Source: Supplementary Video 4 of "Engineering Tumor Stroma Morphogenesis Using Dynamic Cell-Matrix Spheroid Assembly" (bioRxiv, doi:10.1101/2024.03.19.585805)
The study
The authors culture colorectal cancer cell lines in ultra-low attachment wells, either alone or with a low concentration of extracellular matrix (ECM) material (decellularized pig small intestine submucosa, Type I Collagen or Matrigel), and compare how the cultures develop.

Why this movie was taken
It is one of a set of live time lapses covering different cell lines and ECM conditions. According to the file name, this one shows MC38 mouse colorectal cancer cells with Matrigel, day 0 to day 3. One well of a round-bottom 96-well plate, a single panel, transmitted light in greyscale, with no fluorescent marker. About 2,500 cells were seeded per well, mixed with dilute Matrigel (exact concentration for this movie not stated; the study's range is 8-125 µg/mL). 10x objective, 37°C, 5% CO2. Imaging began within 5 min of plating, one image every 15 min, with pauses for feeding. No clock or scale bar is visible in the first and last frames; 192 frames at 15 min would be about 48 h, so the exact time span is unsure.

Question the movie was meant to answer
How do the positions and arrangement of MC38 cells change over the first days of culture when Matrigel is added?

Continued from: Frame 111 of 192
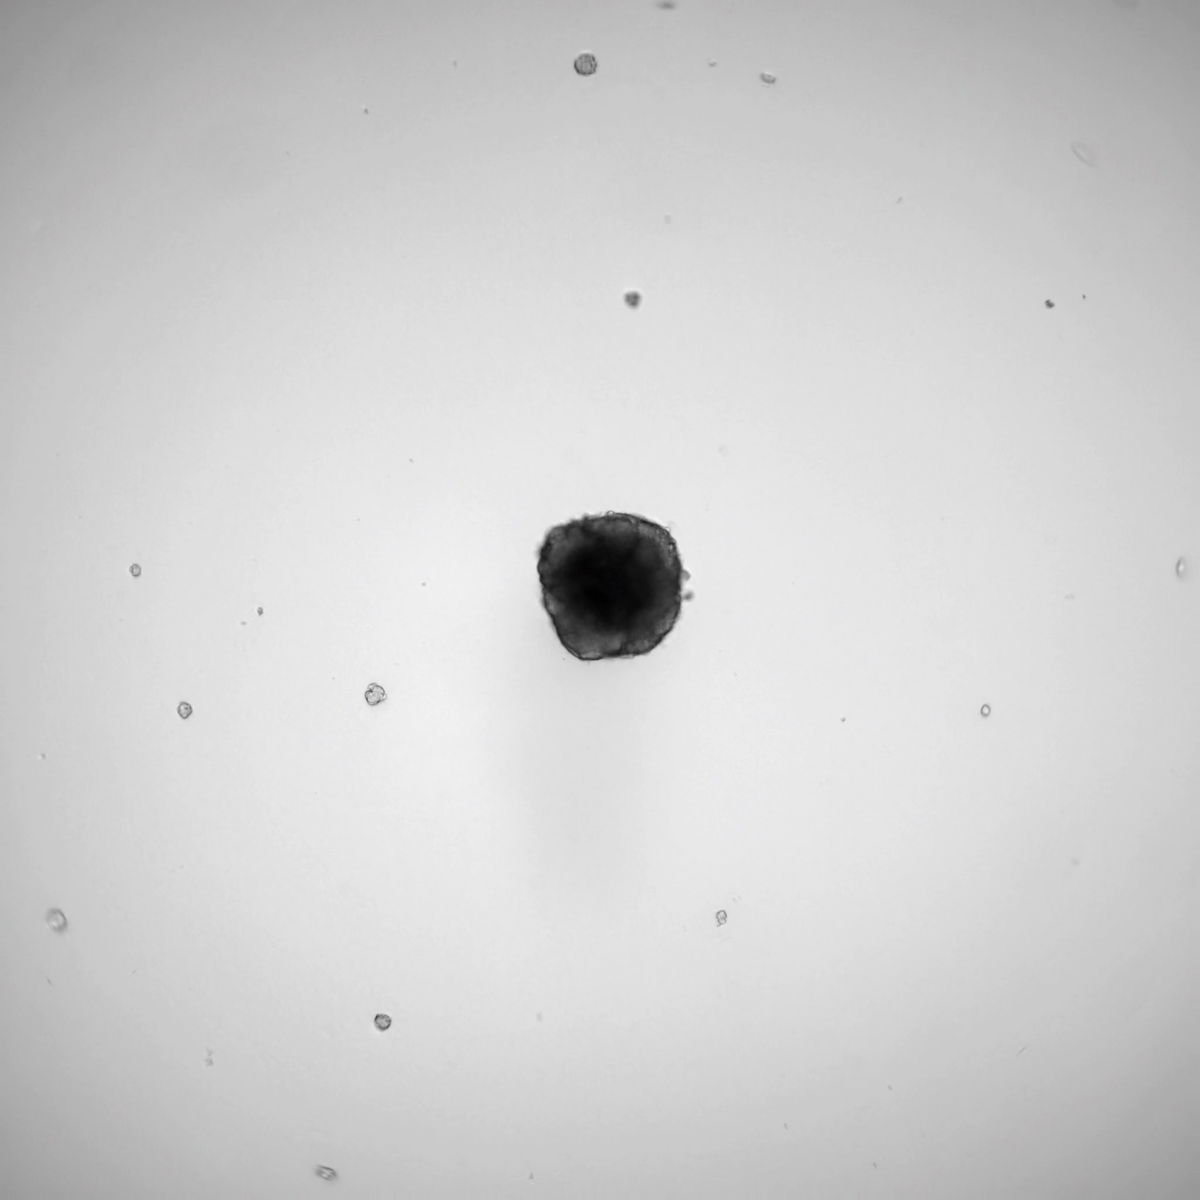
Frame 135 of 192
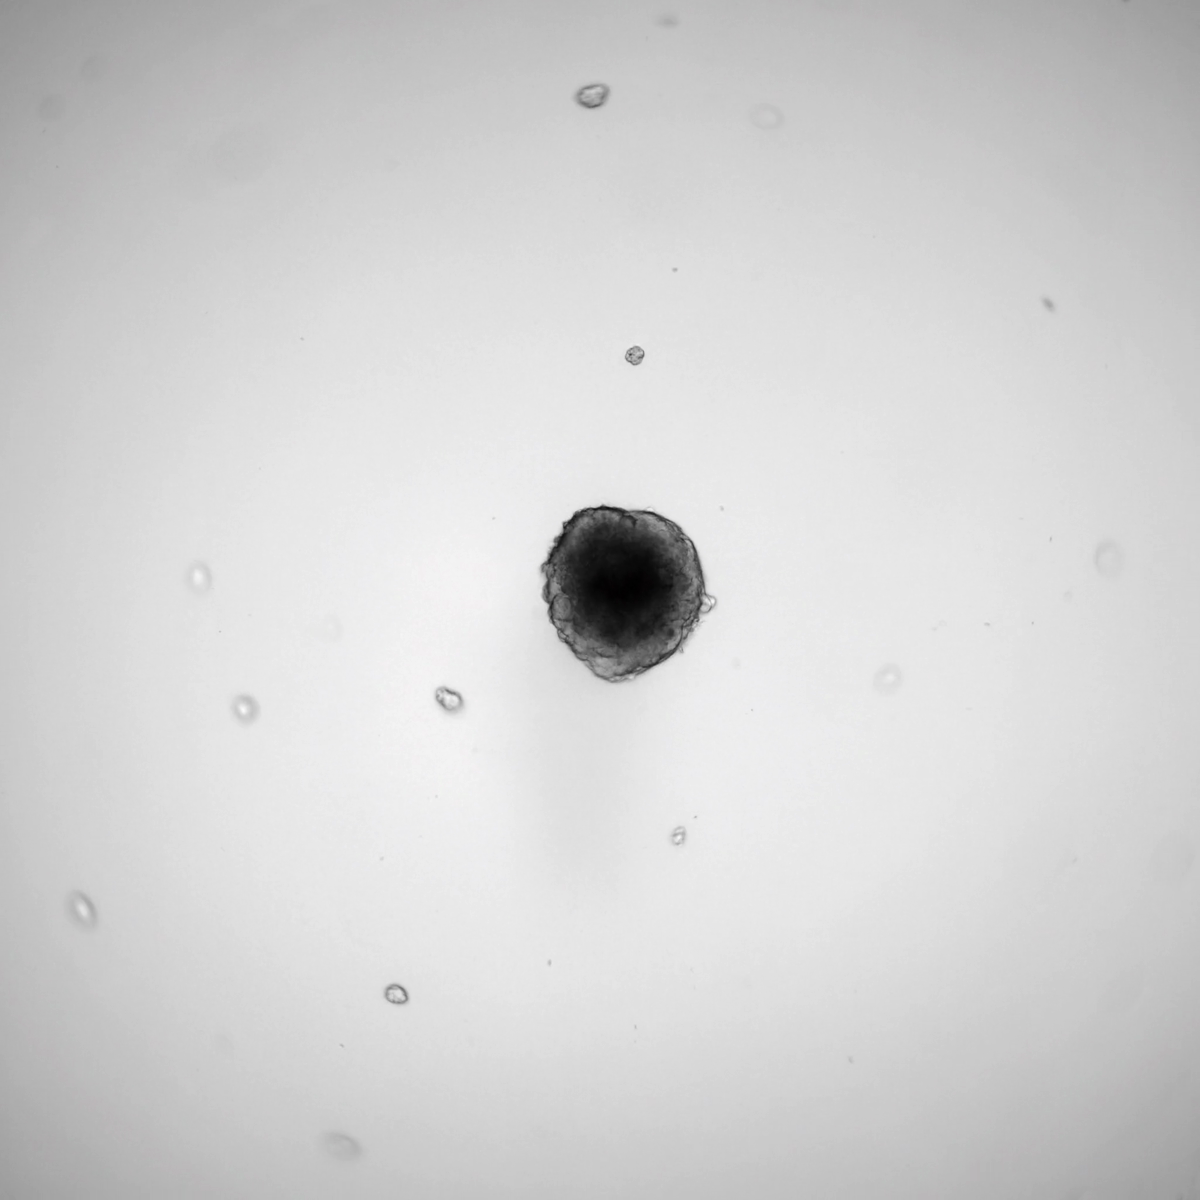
The MC38 spheroid has resumed enlarging: its footprint rises by just over a fifth over about six hours, without a single jump. Because the gain far exceeds the few cells seen arriving, proliferation is the likeliest main cause. The isolated group to one side enlarges by about a quarter over much of the same period and shows more and more cell outlines, which supports division directly, although outer cells loosening or the body flattening could add to the spheroid's gain. Growth is uneven. The squarish lower side bulges into a blunt translucent point, and a paler, bumpy cell layer thickens around the dark core, which itself does not widen. In other spheroids, division is often favoured near the nutrient-rich surface, but no divisions are resolved here. A late focus change exaggerates the surface detail, and darkness alone doesn't show core death.

The clump at the flank loses its outline, probably by joining the surface, and another small group then appears there and touches. Remaining groups still converge as the spheroid's own drift slows.

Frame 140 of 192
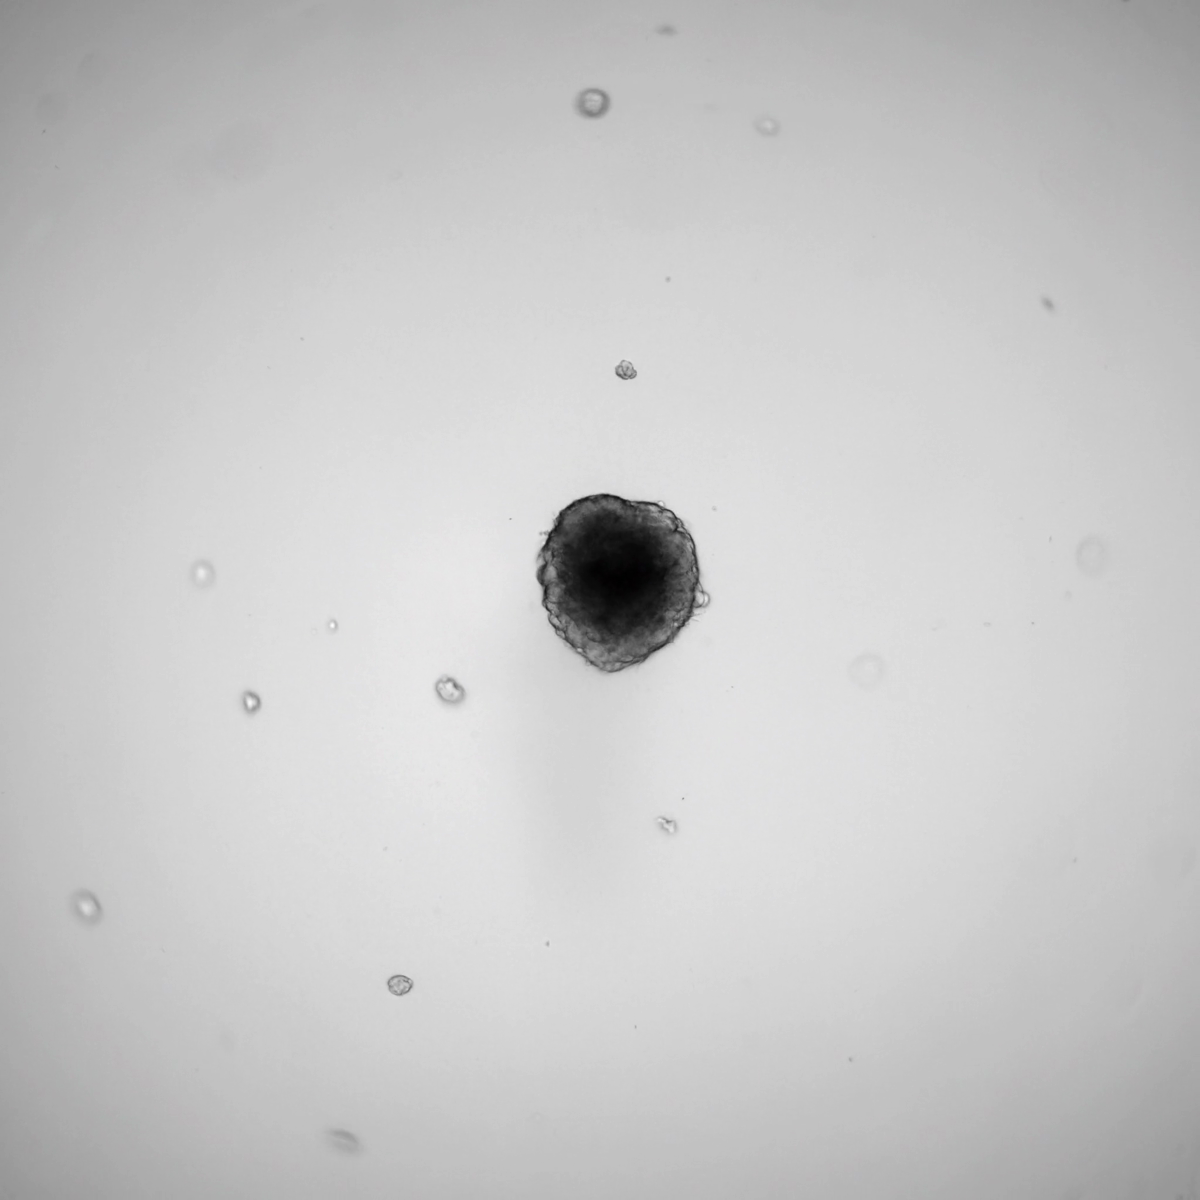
The MC38 spheroid is locally reshaping its surface while its overall footprint stays nearly constant. At the previous rate, about 75 minutes would add only around 5%, too little to measure reliably here, so this doesn't show that growth has stopped. On the upper flank, a smooth convex arc gradually flattens into a shallow dent beside a bumpy shoulder, and rounded cells stand out more along both sides. Uneven cortical tension, cells rounding up or local division could each roughen the rim; a focus shift sharpens some of this detail, but the changed contour is probably real. The lower point persists, so surface tension has not rounded it off.

The group touching the flank keeps its rounded outline: it stays attached but is not yet integrated. The satellite above moves closer and changes from a round ball to separate lobes, showing again that small-group compaction is reversible. Groups on opposite sides still converge as the spheroid shifts slightly, which fits sliding or flow in the curved well better than attraction to the spheroid alone.

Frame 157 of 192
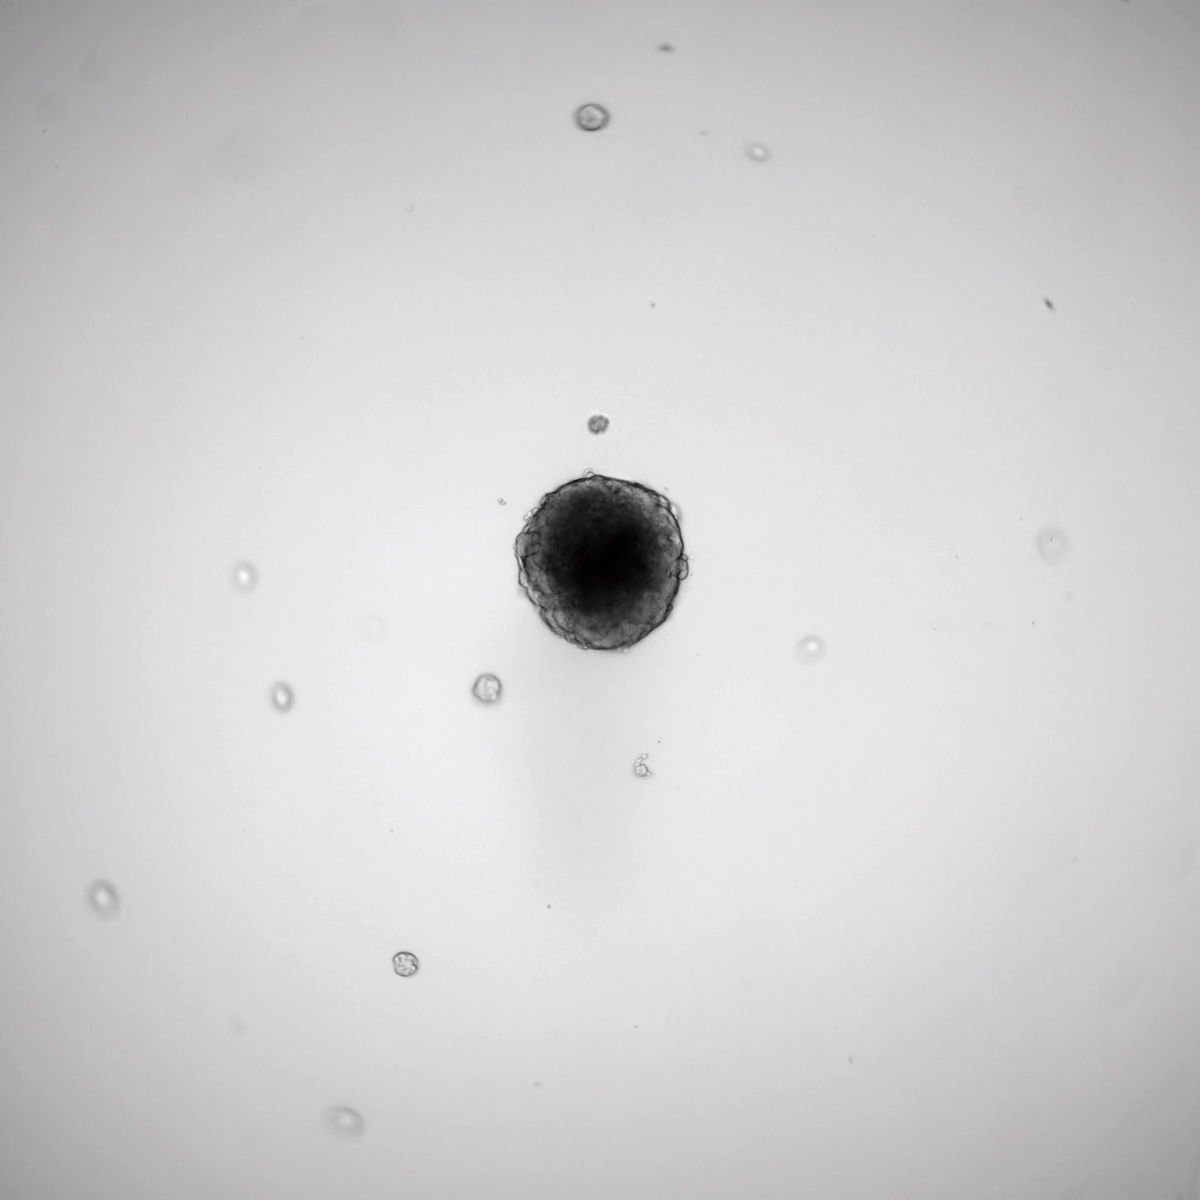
The MC38 spheroid is relaxing toward a rounder shape, so I was too quick to read the lower point as resisting surface tension. Over about four hours that point blunts, mostly in the first half, and later the dent on the upper flank fills, as expected when cohesive, contractile cells exchange neighbours. Slight rolling could contribute. The footprint grows by no more than about a tenth, slower than before, so reshaping outweighs net growth.

The group attached to the flank gradually flattens against the surface but keeps visible cell borders, indicating partial integration. Tiny bodies leave the opposite upper flank late; their small size suggests cell fragments or debris rather than migrating cells.

The satellite above regains a compact, round form and closes most of its gap to the spheroid without touching. The group below stays ragged, with small pieces beside it, probably from weak cohesion or dying cells. Groups still converge from several sides, again fitting passive sliding.

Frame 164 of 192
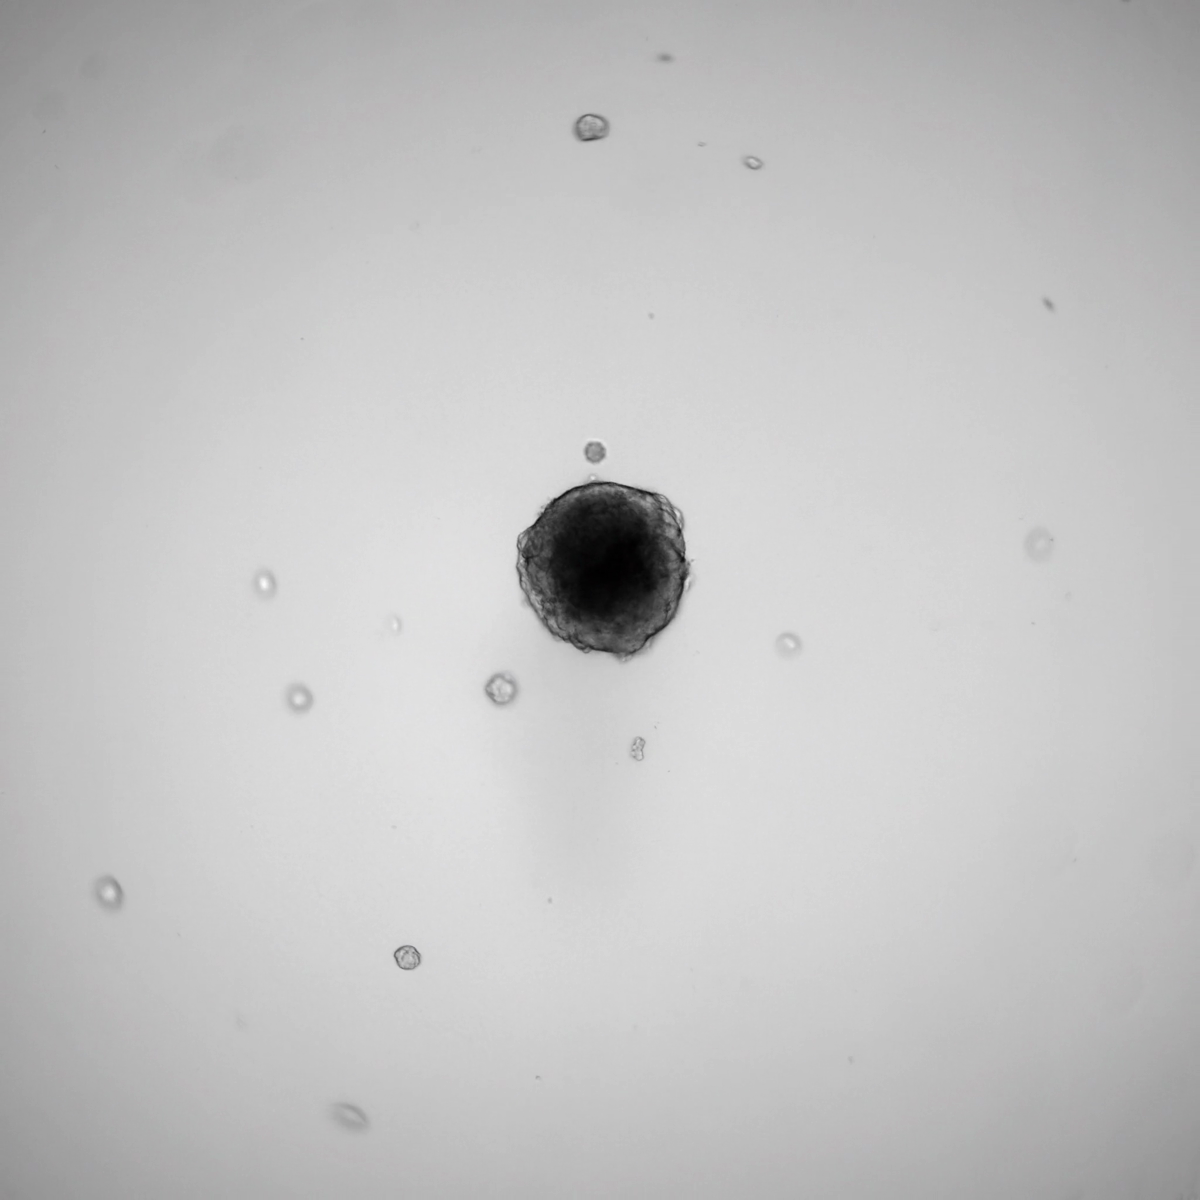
The MC38 spheroid keeps absorbing attached cells and reshaping its surface, with no measurable growth over about 1 h 45 min. The group on its flank loses its rounded outline, mostly within an hour, leaving a small ragged patch, so integration has advanced after many hours of contact. This probably reflects adhesion spreading its cells along the surface while cortical tension flattens them. Rounding is not steady: the opposite upper flank straightens into a blunt shoulder, and a small bump appears below, as expected if cells pull unevenly or divide locally; slight rolling could contribute.

The tiny bodies that had come away from the flank drift back and are lost against it within half an hour. They behave like loosely tethered or freely drifting fragments, and their brief excursion is not outward migration.

The group below draws its trailing pieces into one lobed clump, which weakens my suggestion of weak cohesion or dying cells. The rounded satellite above halves its remaining gap without touching. Groups on several sides still converge, consistent with passive sliding.

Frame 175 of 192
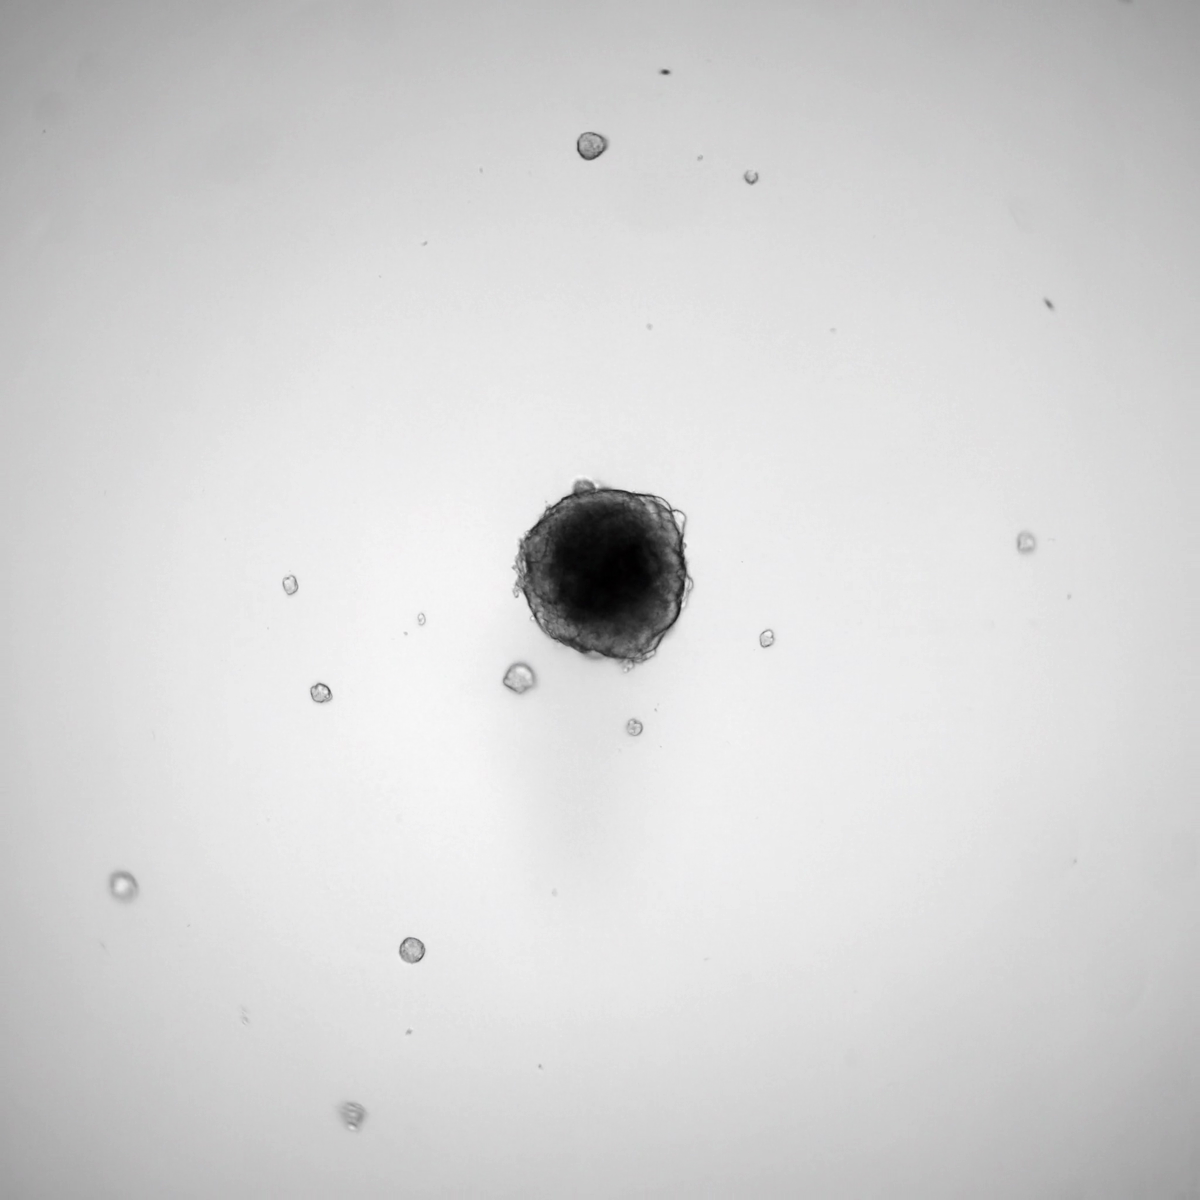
The MC38 spheroid has captured the rounded satellite above it, but shows no clear sign yet of incorporating it. Over about 2 h 45 min the satellite closes its gap and reaches the rim roughly halfway through. It then comes to overlap the rim in this view, leaving only a low dome showing beyond the edge. The rim can be seen crossing its rounded outline soon after contact, so sliding partly in front of or behind the curved surface explains the dome at least as well as flattening does. Adhesion through cadherins, or integrins bound to retained Matrigel, probably holds it there. Its approach speeds up just before contact, where a tiny body sits between the two; a cell bridge could have pulled it in, but sliding or flow remains possible.

The spheroid's footprint is essentially unchanged, so capture adds little to its size. The old ragged patch on one flank gives way to rounded outlines, while small round bodies become prominent opposite: local reshaping, shedding and slight rolling are all possible.

The small lobed group below rounds up, further weakening my suggestion of dying cells. Other groups still converge from all sides.

